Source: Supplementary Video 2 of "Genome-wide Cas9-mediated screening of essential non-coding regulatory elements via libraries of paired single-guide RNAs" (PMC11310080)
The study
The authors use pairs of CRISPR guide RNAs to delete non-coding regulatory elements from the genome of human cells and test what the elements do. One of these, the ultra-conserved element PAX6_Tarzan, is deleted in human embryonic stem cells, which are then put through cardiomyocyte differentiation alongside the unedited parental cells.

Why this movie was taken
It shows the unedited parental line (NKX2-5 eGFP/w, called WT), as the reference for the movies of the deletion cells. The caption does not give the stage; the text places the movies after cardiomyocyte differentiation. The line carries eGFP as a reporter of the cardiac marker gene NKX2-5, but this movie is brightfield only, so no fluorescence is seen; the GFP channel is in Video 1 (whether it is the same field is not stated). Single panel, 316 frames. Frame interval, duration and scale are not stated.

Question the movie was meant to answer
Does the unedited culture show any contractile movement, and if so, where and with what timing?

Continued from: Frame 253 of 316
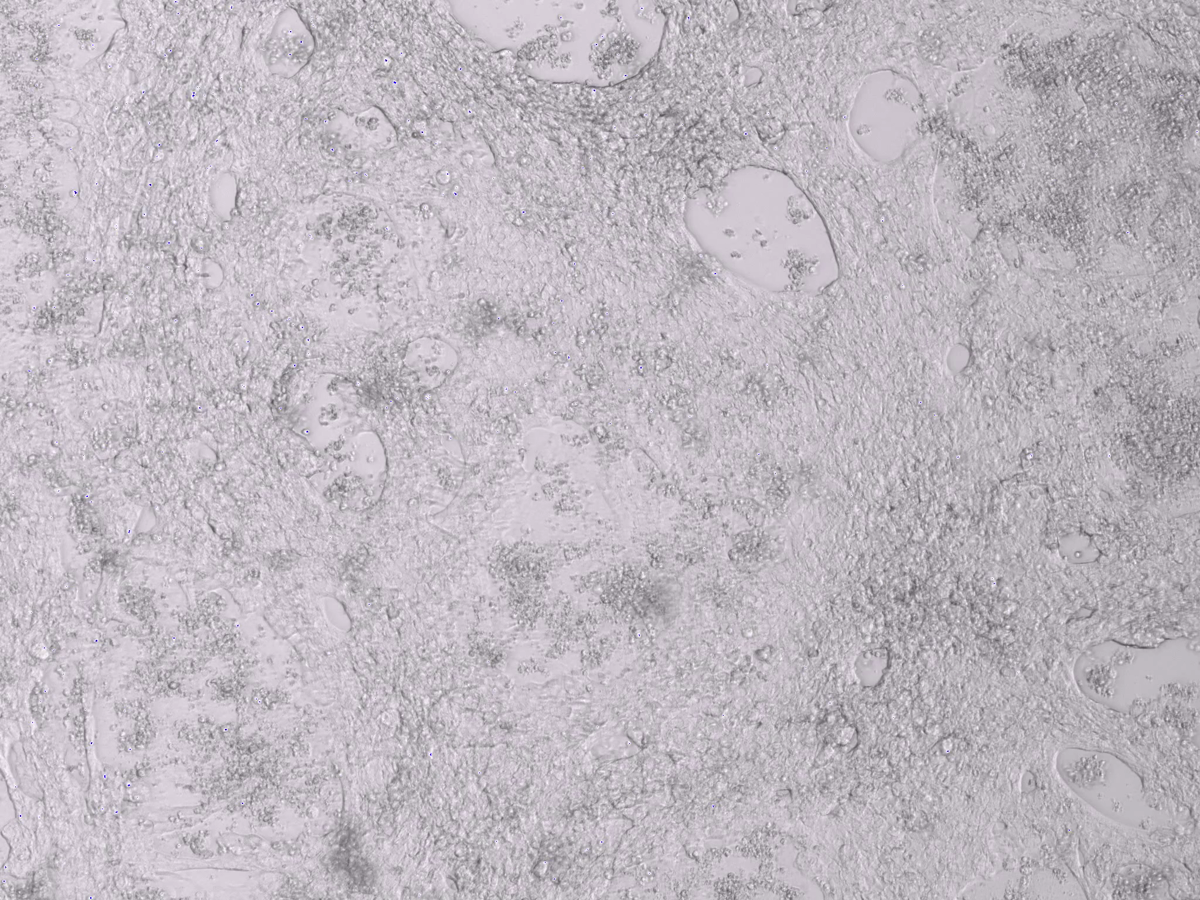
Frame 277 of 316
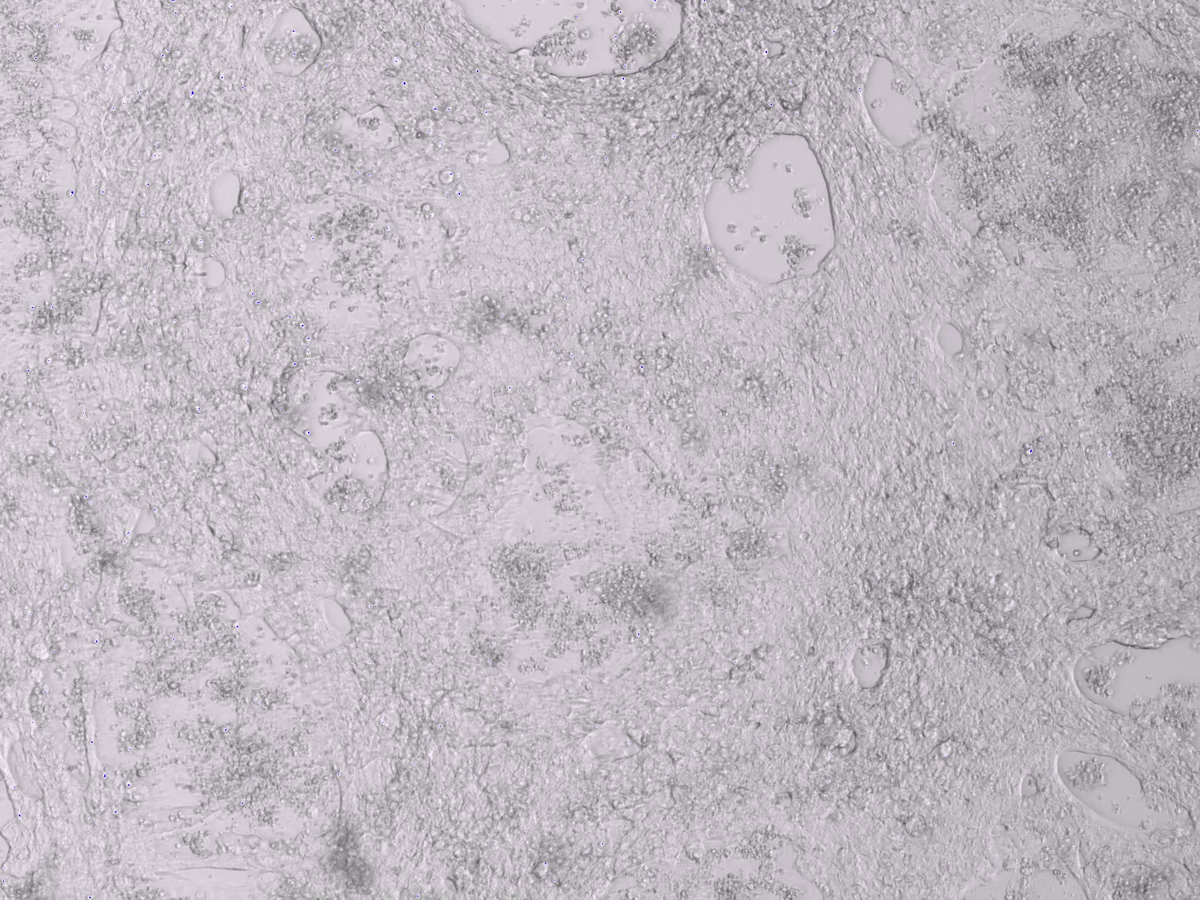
The sheet has rested and launched a fifth pull when the earlier rhythm predicted, so the pacemaker interpretation has passed another test. Tissue is almost still until about 256, creeps toward the upper margin through 261–265, and moves fast from about 266 to 273. Fast onsets near 58, 126, 196 and 266 give intervals of 68, 70 and 70 frames. In stem-cell-derived cardiomyocytes generally, such regularity comes from spontaneous membrane depolarisation and calcium release; neither is visible here.

The first pull again centres on the strip near the upper margin, which packs fastest at about 270, so the earliest cardiomyocytes probably lie in or near it. The notched gap stretches that way, carrying the clusters near its rim part of the distance, the neighbouring gap narrows, and the small gap on the upper tract's far side reopens. By 277 the tract's nearer end and middle are packing, while its far end has only just stopped being stretched. The strip beside the notched gap has tightened too and the round gap has risen, while the lower flank stays loose, awaiting its later activation. The lower-left tissue does not move.

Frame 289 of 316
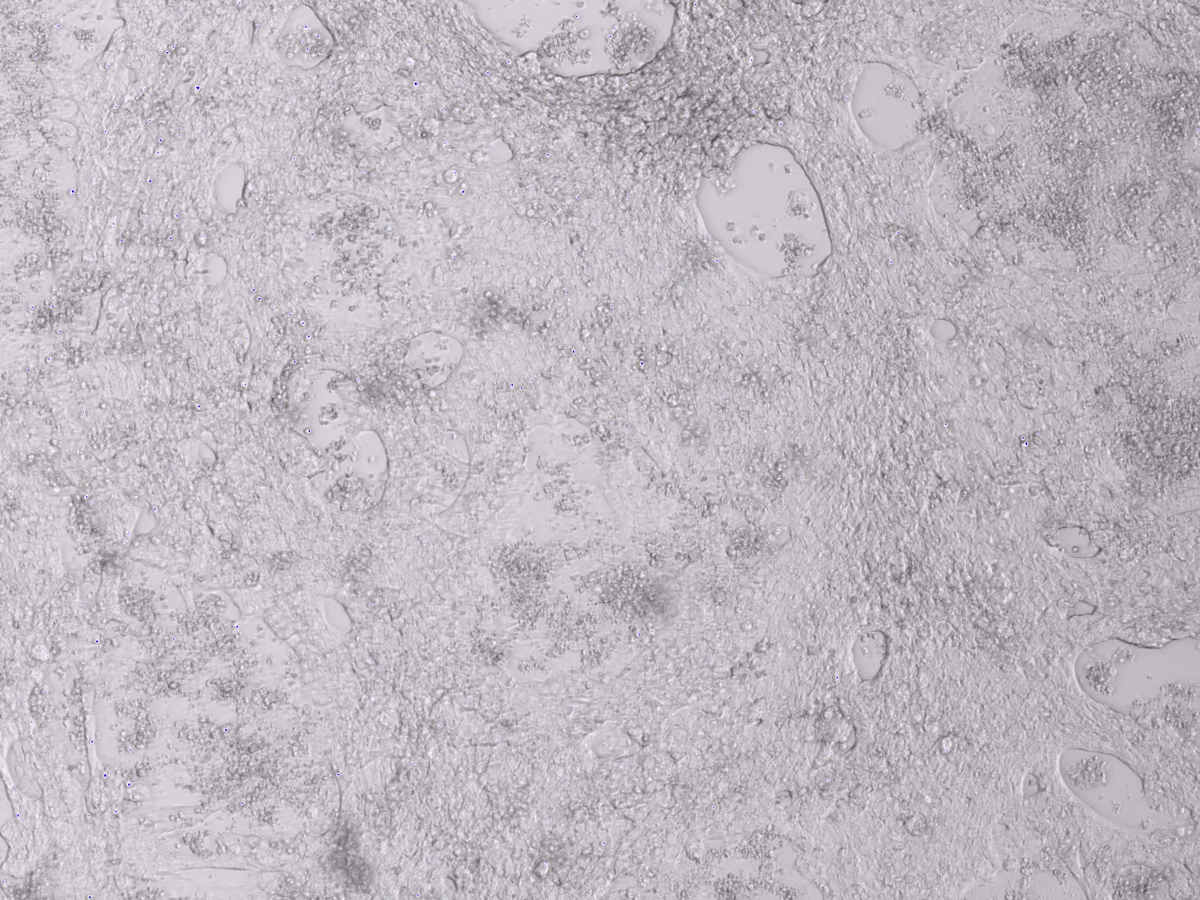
The fifth beat has moved from the upper margin into the upper tract and the near flank. Packing crosses the tract's middle at about 277 and reaches its far end by about 282, and the tract is densest by 287–289. Its middle packed fastest near 69, 137, 207 and 277, three intervals of 68–70 frames, so the delay between upper margin and tract also stays stable.

The notched gap's upper rim holds near its limit until about 280, then skews toward the tract. The neighbouring gap widens, and far-flank gaps move in, so tissue converges on probably active cells.

Tissue beside the flank's round gap tightens by about 284, and the gap has nearly finished rising by 283 and becomes rounder. Tissue below it packs by about 289, while the gap farther down lengthens upward and a gap on the right shifts inward. The near flank is therefore probably already shortening, in parallel with the tract's far end, though pull from above could contribute. The lower-left tissue does not move.

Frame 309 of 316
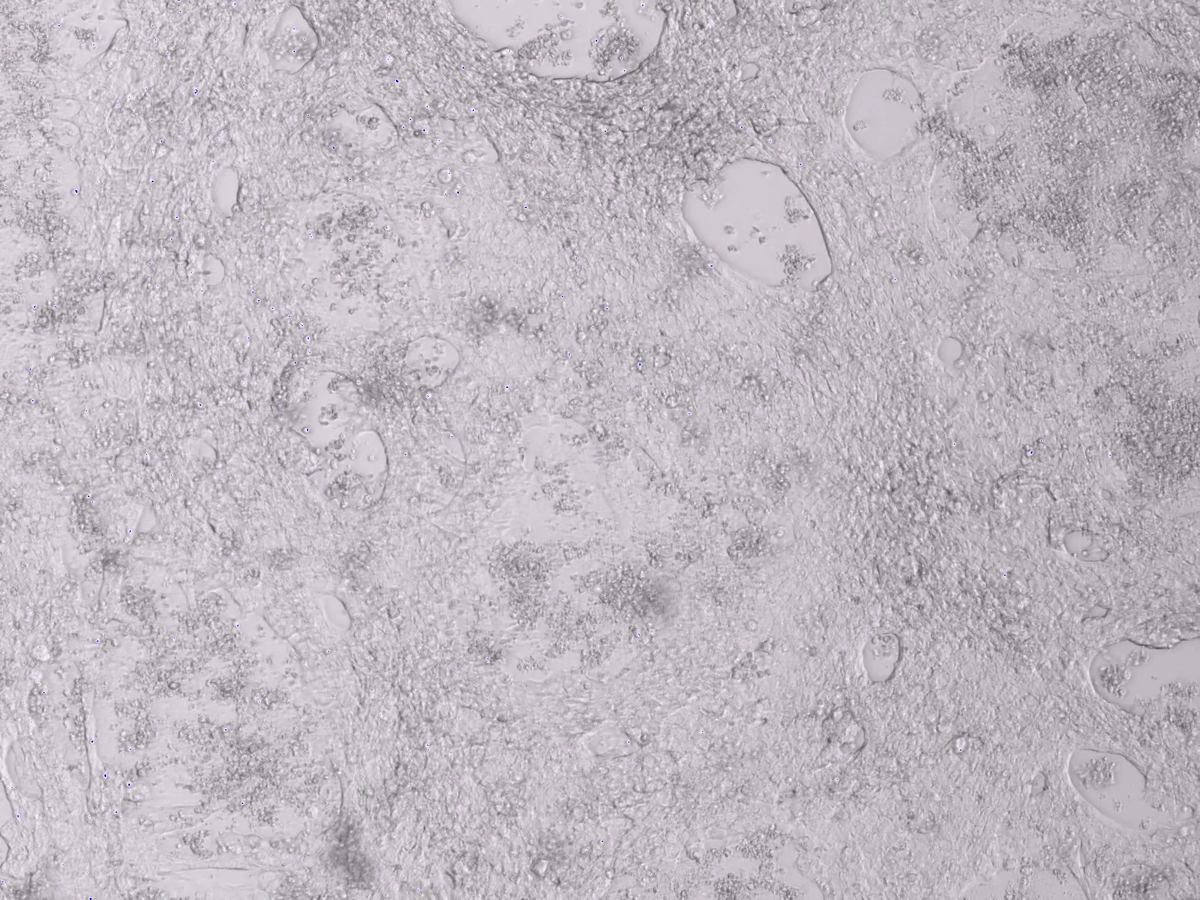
The near flank contracts again, but its lower end behaves differently in this beat. The middle of the flank packs fastest at about 289, on time after 83, 150 and 220, and stays dense to about 301 while the upper tract loosens. The lower flank, which packed at about 86, 157 and 226 in the earlier beats, is instead stretched until about 304 and packs only at about 308, some 12 frames late.

The cause visible on film is a stronger sideways pull. The gaps near the far-right margin move outward to about 304–306, roughly twice as far as in the fourth beat. The small gap just below, after rising to about 294, is dragged sideways with them and becomes rounder, and tissue near the far-right gaps packs together. Cardiomyocytes at or beyond that edge probably shortened harder, or slightly earlier, and overpowered the lower flank; whether its own activation was also delayed cannot be told from movement.

Elsewhere the beat follows its usual routes: the notched gap's upper rim returns, and the far-flank gaps turn back at about 290 above and 297–301 below. The lower-left tissue does not move, so visible beating is regional and regular, though not identical each time.

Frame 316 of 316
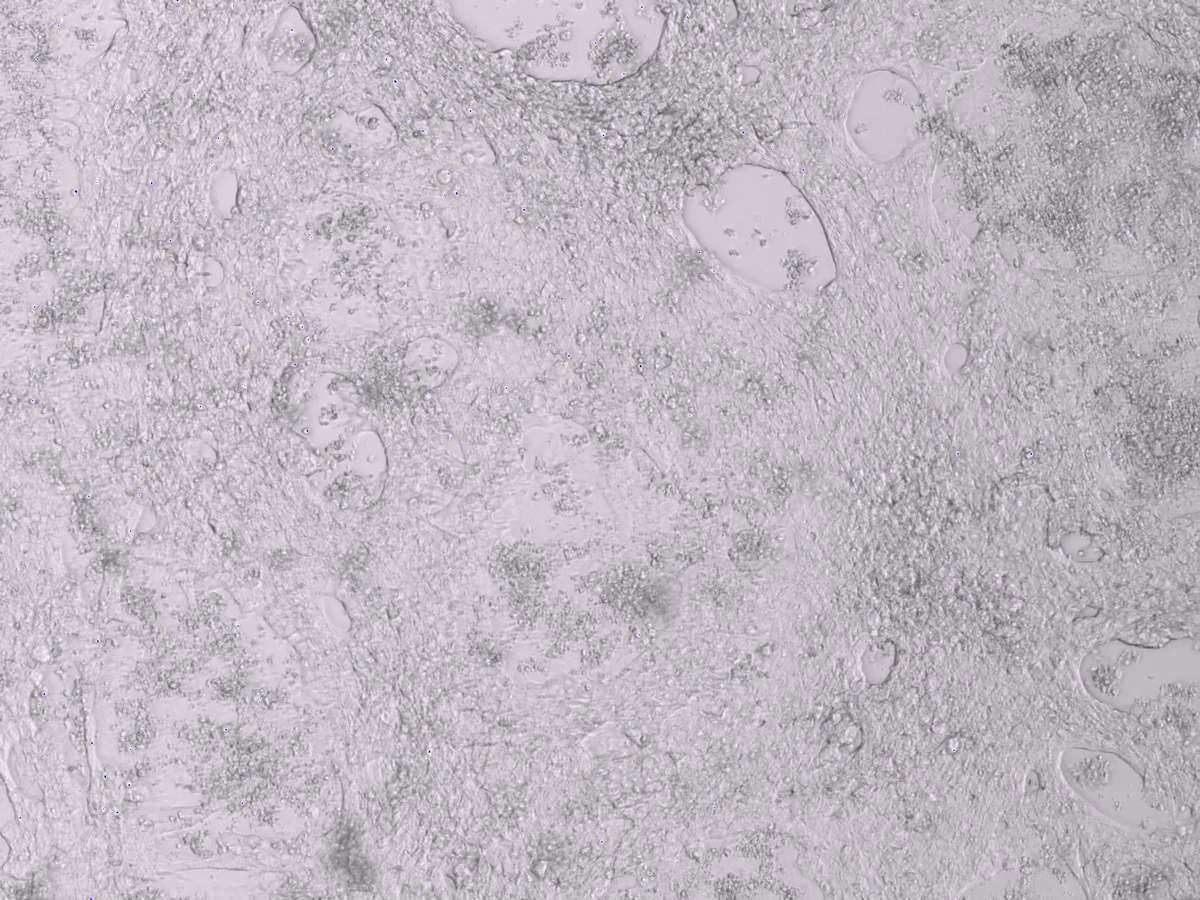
The near flank is beginning to release the fifth beat, and the movie ends before the sheet returns to rest. Its upper part loosens from about 310, while cells farther down, delayed by the sideways pull, are still packed at 316. Loosening of the upper part near 98, 168, 240 and now 310 keeps the spacing of about 70 frames. The notched gap's upper rim and the flank's round gap still slide away from the upper tract, and the gap just below starts to drift back from its sideways excursion.

The far-right gaps move steadily inward while the lower flank is still packed, so shortening at its edge may contribute alongside release of the pull at or beyond the far-right margin.

The parental sheet therefore beats regionally and regularly over five beats. Each starts in or near the strip at the upper margin and spreads both along the upper tract to the far flank and down the near flank, with the lower-left tissue still throughout. One pacemaker driving coupled cardiomyocytes fits best, but brightfield shows only movement, and the unknown frame interval prevents stating a beat rate.

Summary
The unedited culture behaves as a regional cardiac sheet: contraction sweeps through it as a travelling wave and pulls on softer tissue around gaps. Five beats are seen, the first already under way at frame 1 and the fifth cut off during release at 316. Each visibly begins in a strip near the upper margin, between the largest gap and the notched gap's neighbour (fast onsets near 58, 126, 196 and 266). From there it spreads two ways: along the dense upper tract (middle packing near 69, 137, 207 and 277) to the far flank, and past the notched gap down the near flank (middle packing near 83, 150, 220 and 289). Most tissue is stretched before it shortens. The near flank releases last, and the sheet rests briefly before the next pull. In cardiomyocytes generally, calcium release drives shortening, calcium removal allows relaxation, and gap junctions carry excitation between cells. A single spontaneous pacemaker feeding coupled cells fits the repeated order best, but neither voltage nor calcium was recorded. In other stem-cell-derived cardiomyocyte sheets, excitation spread one way while contraction began at several sites (PMC7511828), so movement order need not equal activation order.

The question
Yes, the unedited culture contracts, and the movie answers this clearly. The upper margin, upper tract and near flank move most, the far flank less. The lower-left, the central island and the upper-right patch stay still, which excludes stage drift. Beats recur every 66–70 frames by the same routes. Timing is only partly answered: without a frame interval there is no beat rate, and a pacemaker just beyond the upper margin is possible. Video 1 shows the same field: tissue with strong NKX2-5 eGFP includes the parts that move most, while the still patches are as dark as bare gaps. The deletion field in Video 4 shows no such movement by the same measurement, but one field per line cannot establish what the deletion changes.

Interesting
First, the wave is slow relative to the cycle: it takes about 25–35 frames, over a third of a beat, to travel from the upper margin to the lower end of the near flank. This could mean slow conduction through weakly coupled cells, though stretch before shortening blurs the timing. The lag is well supported, its cause uncertain. Calcium or voltage imaging with and without a gap-junction blocker would test it; blocking contraction with blebbistatin would show whether stretch contributes.

Second, the lower-left tissue stays still through every beat, and Video 1 shows almost no eGFP there. Lack of NKX2-5-expressing cardiomyocytes is therefore the likeliest reason, although firm attachment could add to it. Troponin staining and local pacing of this field would settle it.

Third, the beats are not identical near the far-right margin. The gaps there moved little outward in the first two beats, more in the third and fourth, and most in the fifth, when the sideways pull stretched the lower flank and delayed its packing by about 12 frames. In beats two to five the pull peaked 68–71 frames apart, so it keeps the main rhythm while its strength varies. Another muscle group at or beyond that edge is likely, since eGFP-positive tissue reaches it. Wider-field calcium imaging would test this.

